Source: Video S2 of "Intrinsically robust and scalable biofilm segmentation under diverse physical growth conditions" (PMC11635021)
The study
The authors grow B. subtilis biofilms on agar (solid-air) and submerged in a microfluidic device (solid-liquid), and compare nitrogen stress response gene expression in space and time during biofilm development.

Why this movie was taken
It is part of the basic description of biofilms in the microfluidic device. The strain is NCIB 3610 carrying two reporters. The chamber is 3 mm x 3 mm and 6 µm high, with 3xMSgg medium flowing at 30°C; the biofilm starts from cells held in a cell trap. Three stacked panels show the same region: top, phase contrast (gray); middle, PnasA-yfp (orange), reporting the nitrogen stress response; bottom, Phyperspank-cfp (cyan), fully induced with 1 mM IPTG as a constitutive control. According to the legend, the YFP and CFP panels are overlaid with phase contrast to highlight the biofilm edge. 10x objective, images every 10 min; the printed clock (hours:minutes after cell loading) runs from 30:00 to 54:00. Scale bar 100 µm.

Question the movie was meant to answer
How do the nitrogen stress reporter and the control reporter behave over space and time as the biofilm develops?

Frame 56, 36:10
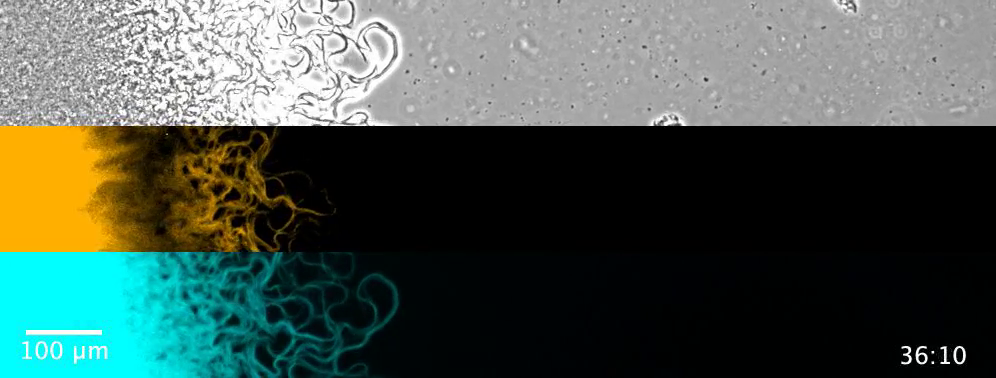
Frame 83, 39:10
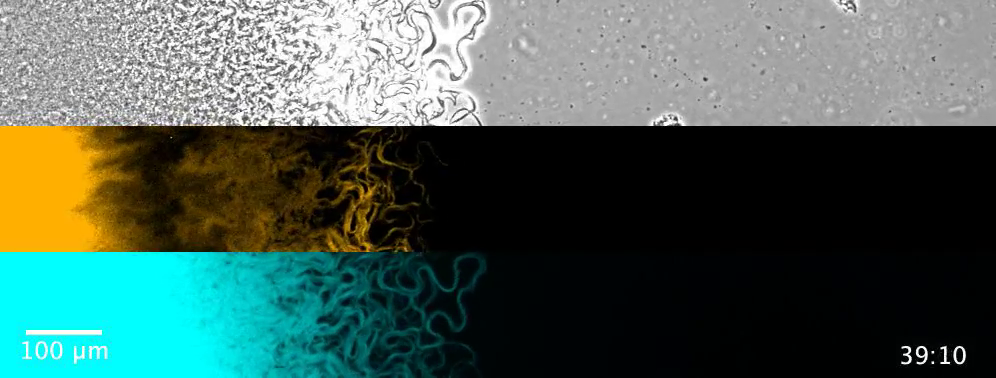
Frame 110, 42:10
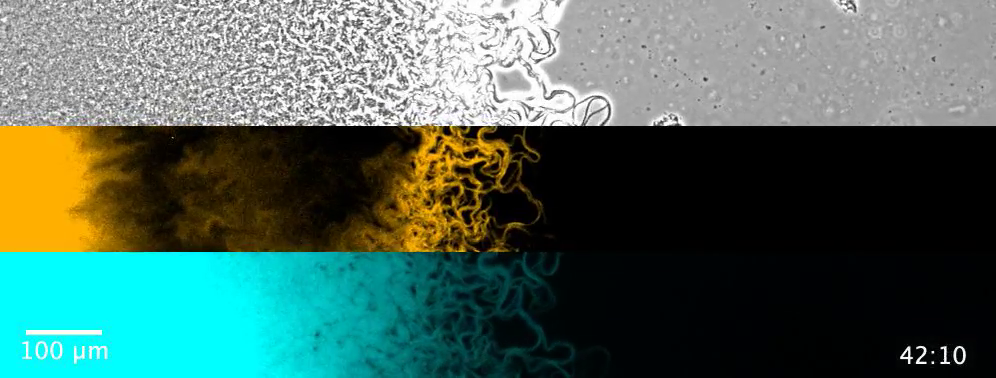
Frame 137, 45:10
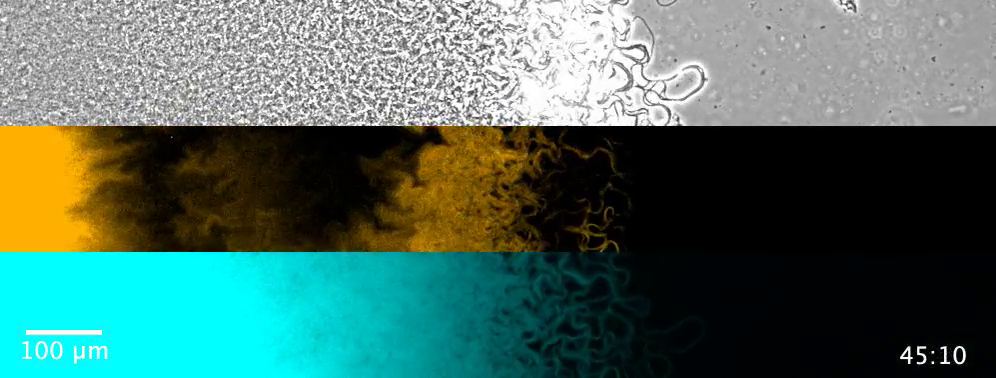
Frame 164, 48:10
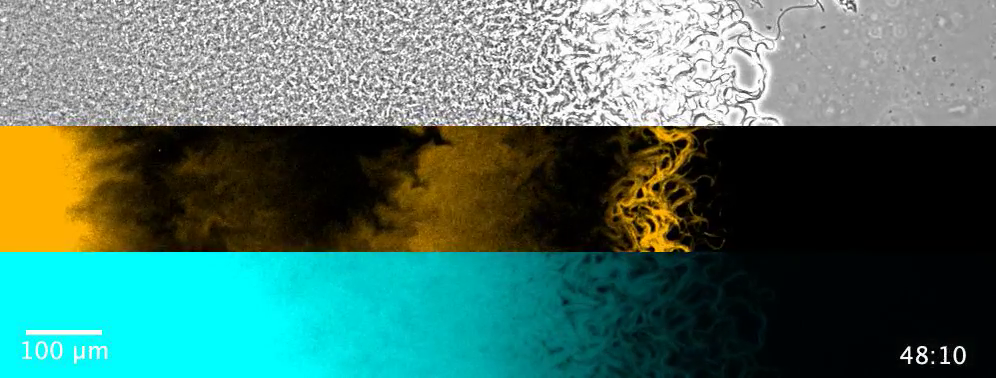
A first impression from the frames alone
Nitrogen stress pulses every 6-7 h in young edge growth and is laid down as stationary bands, while the constitutive control shows no matching bands. Frames show: PnasA-yfp rises in young bundles to peaks near 35-36, 42-43 and 48 h and is rising again at 54 h. Each pulse after the first starts mainly in loops that had little or no YFP, and then settles into a fixed band with about 300 µm spacing. CFP marks cells throughout the dark zones. A simple nutrient gradient predicts one stress zone that follows the front, not repeated stripes under steady flow. Inference: an oscillator in growing cells is frozen as they stop moving (clock-and-wavefront), here in a submerged biofilm with constant medium supply, so drying or depletion of agar is not required.

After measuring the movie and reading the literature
Repeated nitrogen stress bands in a submerged biofilm
As the submerged bacterial film spreads, its growing edge switches a nitrogen stress gene on and off about every six to seven hours and leaves fixed stripes behind; this is real in the movie and is the main result of the source paper.

What the movies cannot settle comes first. They hold no perturbation and I tracked no single cells, so an internal clock is not shown by them. One spacing test also went partly against the simplest version of the model.

What is seen is firm. The edge of this submerged biofilm turns its nitrogen stress reporter on and off and leaves the "on" episodes as stripes. YFP 60-200 µm behind the front peaks at 35.3, 42.7 and 48.7 h and is rising at 54 h. Pulses 2 and 3 appear in 4 of 4 lateral lanes; the first is weak and found in 3 of 4. Four bands stand in 4 of 4 lanes, 243-321 µm apart, and the second keeps its place for 11 h.

The gaps hold cells: among CFP-marked pixels near the edge, the YFP-positive share goes 0.04, 0.99, 0.28, 0.82. CFP has no peaks where it can be read, but it is clipped over the first band, and near the edge it is not flat: one rise at 41 h, then a decline. So the control excludes matching bands only for the later ones.

Video S1 repeats it: the 43 h pulse in 6 of 6 sectors, the 36.8 h pulse in 6 of 7, the 48.9 h pulse in 3 of 4. That makes two biofilms of two. Lamp or focus steps are too small to explain either, though S1 has 10-15% dips near some pulses.

In the main movie, front advance between pulses (308, 273 µm) matches the bands (288, 287 µm). In S1 the second gap agrees within about 20%, but the first exceeds edge advance in 6 of 6 sectors. The model concerns the wavefront, which can move faster than the edge; S1 lacks the CFP needed to check that.

The cause therefore rests on the paper: rings vanish in tnrA(M96A) and gltA mutants, persist without two quorum-sensing systems, and scale with wavefront speed. Flow rate was not varied. Since rings form under flow, drying agar is not required, though the period is about twice as long on agar.

The source paper (PMC11635021) reports all of this, cites Video S2 for it and plots this region in Figure 2F-I. The agar work, Chou et al. 2022, could not be opened. Nothing in the finding is left as new. Two leftovers are small: Figure 2's axis seems about 1.3 times short of the movie bar, and the bands fade while CFP there rises, so only their position is frozen.

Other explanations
1. Periodic medium, pump or temperature drive (about 0.06). For: both movies peak near 43 and 48.7 h; medium was replenished in S1 at 33:20-33:30. Against: only one replenishment is stated; device periods scatter widely, about 3-12 h (Fig 2K); feedback mutants lose rings. Not testable in the movies.
2. Lamp, focus or display scaling (below 0.02). For: S1's 10-15% dips near pulses. Against: in the main movie stationary areas step by 1-7 levels while the front changes several fold.
3. Density or growth pulses (about 0.03). For: outer-edge r 0.83 and one CFP rise at 41 h. Against: CFP has one rise where YFP has three; YFP-positive share swings 0.04-0.99 among CFP-positive pixels.
4. One nutrient-gradient stress zone following the front (about 0.01). Against: front speed 39-45 µm/h between pulses, yet the signal switches repeatedly and leaves several bands. A delayed nutrient feedback that itself oscillates is a form of the clock and is not excluded by the movie.

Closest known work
Nearest opened: PMC11635021, the source. Same movie, observation, explanation and most of the suggested tests. Nothing of the finding is left as new; what I add is a check by lane and sector, and the first-gap mismatch in S1.
PMC9426452 (opened at passages): commentary citing Chou et al. 2022 for sporulation and nitrogen stress patterns in B. subtilis; no microfluidics.
PMC8754390 (Chou et al., Cell 2022): could not be opened; by the source's account, same oscillator and rings on agar. Differs by habitat.
PMC12694845, PMC7062081 (not opened; abstracts): models of collective metabolic oscillation; no frozen nasA bands mentioned.

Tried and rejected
CFP bands matching YFP: r 0.54 not stable to polynomial degree or frame. Scale bars 72 px (main) and 24 px (S1): wrong, replaced by 76 and 65 px; S1 radii in a check discarded. S1 pulses divided by trap brightness: biased by trap dips, replaced by raw traces, which lowered the 48.9 h count to 3 of 4. Edge speed as a stand-in for wavefront speed: fails for the first gap in S1, 6 of 6 sectors. Pulse 1 as a full pulse: only 3 of 4 lanes, weak.

